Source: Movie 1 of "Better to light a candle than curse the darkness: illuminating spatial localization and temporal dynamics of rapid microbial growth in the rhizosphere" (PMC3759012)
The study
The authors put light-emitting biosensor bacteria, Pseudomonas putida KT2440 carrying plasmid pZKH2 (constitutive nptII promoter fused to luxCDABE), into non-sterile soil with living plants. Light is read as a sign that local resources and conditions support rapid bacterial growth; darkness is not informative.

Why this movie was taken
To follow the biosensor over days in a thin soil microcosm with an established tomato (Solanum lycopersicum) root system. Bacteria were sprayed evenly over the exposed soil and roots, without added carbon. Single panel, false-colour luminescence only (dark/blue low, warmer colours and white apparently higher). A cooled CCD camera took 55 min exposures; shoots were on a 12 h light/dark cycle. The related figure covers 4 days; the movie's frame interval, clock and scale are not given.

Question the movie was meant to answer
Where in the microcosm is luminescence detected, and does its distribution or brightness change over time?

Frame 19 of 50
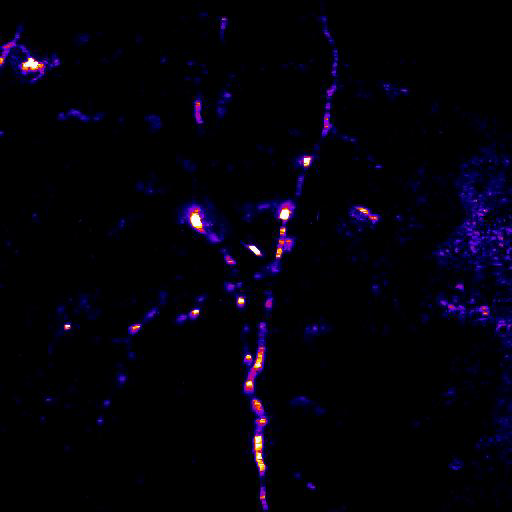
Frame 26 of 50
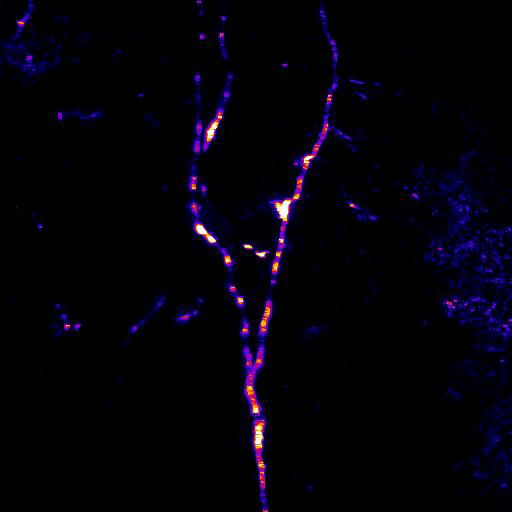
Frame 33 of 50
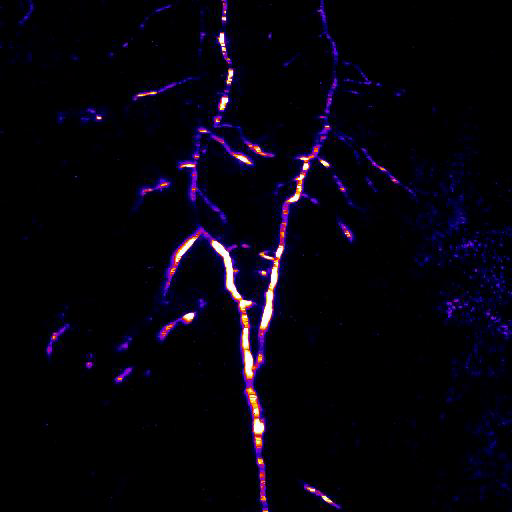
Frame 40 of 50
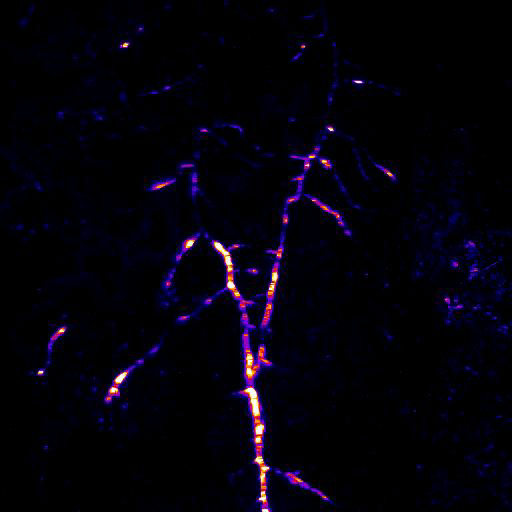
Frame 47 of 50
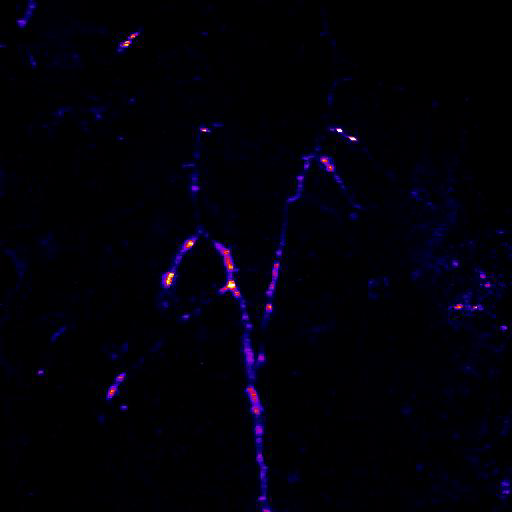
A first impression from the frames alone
One fine lateral flares repeatedly, each flare lasting only a frame or two. Seen: two spots on this lateral light strongly at frames 22-23, and the outer one has almost gone by frame 24. Several short segments light at frames 29-31. An inner stretch is intense at frame 40 and weak at frame 41. A short line farther out is bright at frame 44 but faint at frames 43 and 45, close to the outer spot of frames 22-23. The lateral was already visible at frames 2-5. Known: lux light can change quickly with oxygen and FMNH2, without a change in cell number. Inference: on and off within about a frame seems too quick for growth followed by death, so brief exudate or oxygen pulses, or metabolic switching in a resident colony, fit better. The line-shaped flares on a known root argue against cosmic-ray hits.

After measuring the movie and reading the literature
Brief bacterial light flares along a tomato rootlet
Light-emitting soil bacteria on one thin tomato root flared five times over about two days, each flare fading within a few hours; the timing fits short-lived food supplies, but the cause was not measured.

A thin lateral root at the upper right of the tomato microcosm does flare, five times, but only three of the five flares are as short as the one or two frames first described. Frame 2 shows the rootlet running outward and forking. The biosensor bacteria brighten at its upper fork tip (frames 22-23), an inner stretch (23-25), a middle stretch (28-31), the inner stretch again (39-40) and the lower fork (44). Most flares have dim shoulders. Some light credited to this lateral belongs to its neighbours.

The frame-44 line looked most like a particle hit on the camera. It probably is not: a faint line at nearly the same angle is present in frame 43, the line lies wholly on the root seen in frame 2, a 2.2% chance for random placement, and two off-root specks leave nothing in adjacent frames. Its width does not decide the matter.

Matching the dated panels of Figure 9C by eye gives about two hours per frame, so flares last roughly two to eight hours. The reporter is known to behave this way. Glucose-pulsed filters light after about an hour and fade within about 2.5 hours of the pulse ending. Starved citrate cultures relight with carbon and not with oxygen or water. Soil populations flash repeatedly when given glucose. Brief local carbon supply is therefore the best explanation, and cell death is unnecessary. It remains an inference. Water alone also raised light in soil, glucose gave no response in growing cultures, and no chemistry, oxygen or cell-number channel exists.

Is this lateral special? Somewhat. Strictly brief flares make up 13 of 105 isolated events: five fragments in the box around this lateral and eight elsewhere. At a lower threshold they are 14 of 114, two here and twelve elsewhere. About 30% fall off the frame-2 root map, so a few could be soil patches or hits. Flares here are shorter than average (2.3 against 4.1 frames). An apparent outward order failed a shift test (p = 0.21 and 0.91) and is dropped.

The paper already calls tomato light highly dynamic, non-diel and wave-like, and one Figure 9C panel shows one of these flares without comment. What is left as new is the timing of five flares on one root, with one site relighting after about 32 hours. Verdict: real, probably ordinary, cause untested.

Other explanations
1. Water or oxygen changes at the root: 20%. For: water gave visible pulses in Fig 7, attributed by the authors to mobilised carbon; lux needs oxygen. Against: oxygen and water did nothing in Fig 4, although those cultures may not have been oxygen-limited. Not testable here.
2. Growth followed by grazing or death: 10%. For: at 2 h per frame growth can contribute to the rise; grazing protozoa are mentioned. Against: not required, since specific light falls to zero at stationary phase; the inner site relights.
3. Cosmic-ray hit or codec artefact: about 3% for the set, about 8% for the frame-44 line. For: nearly single-frame, straight, narrow; hit-like specks do exist off-root. Against: frame-43 precursor, 2.2% chance overlap, no leakage around 2 specks.
4. Optics (bag holes, condensation, small root movement): 7%. For: a perforated bag covered the soil. Against: no hole-period peak found, though that test had no positive control so it counts little; neighbours do not step together, which excludes a global change but not a local droplet.

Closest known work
Nearest: PMC3759012 (source, opened). Same movie, reporter and roots; reports dynamic light in acropetal waves, one panel containing a flare, and carbon pulses that raise and lower light over hours. Left as new: only the measured timing of five brief flares on one lateral, with one site relighting.
PMC7371648 (opened): lux proline biosensor on pea roots, zone-dependent light over days, notes lux dependence on oxygen, ATP and reducing power; inducible promoter, agar plates, imaging days apart, so hour-scale flares could not be seen.
PMC11574552 (opened at searched passages): Bacillus subtilis live imaging with lettuce in transparent soil; mentions transient damage at lateral emergence as a local nutrient hotspot; no flares in the passages read.
PMC8614114 (opened; root terms hit only the reference list): lux-eYFP reporters that could separate cell number from light.
PMC13150310 (abstract only): anoxic microsites near wheat roots; relevant to the oxygen rival, no lux.
Ten searches, titles and abstracts only, found no report of hour-scale repeated lux flares on one lateral.

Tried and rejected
Outward wave along the lateral: withdrawn (p = 0.21 and 0.91), although unshifted lag correlations reached 0.67 and 0.45. 'Similar flares at about 50 sites': withdrawn; strict counts are 13 of 105 or 14 of 114. Cosmic-ray or codec explanation: disfavoured, not excluded. Global brightness step: rejected. Bag-hole periodicity: none found, no positive control. Diel locking: flares scattered by inferred clock, too few to test. Repeated frames: none. Part of a check and all of a check failed through coding errors and were rerun in a check.

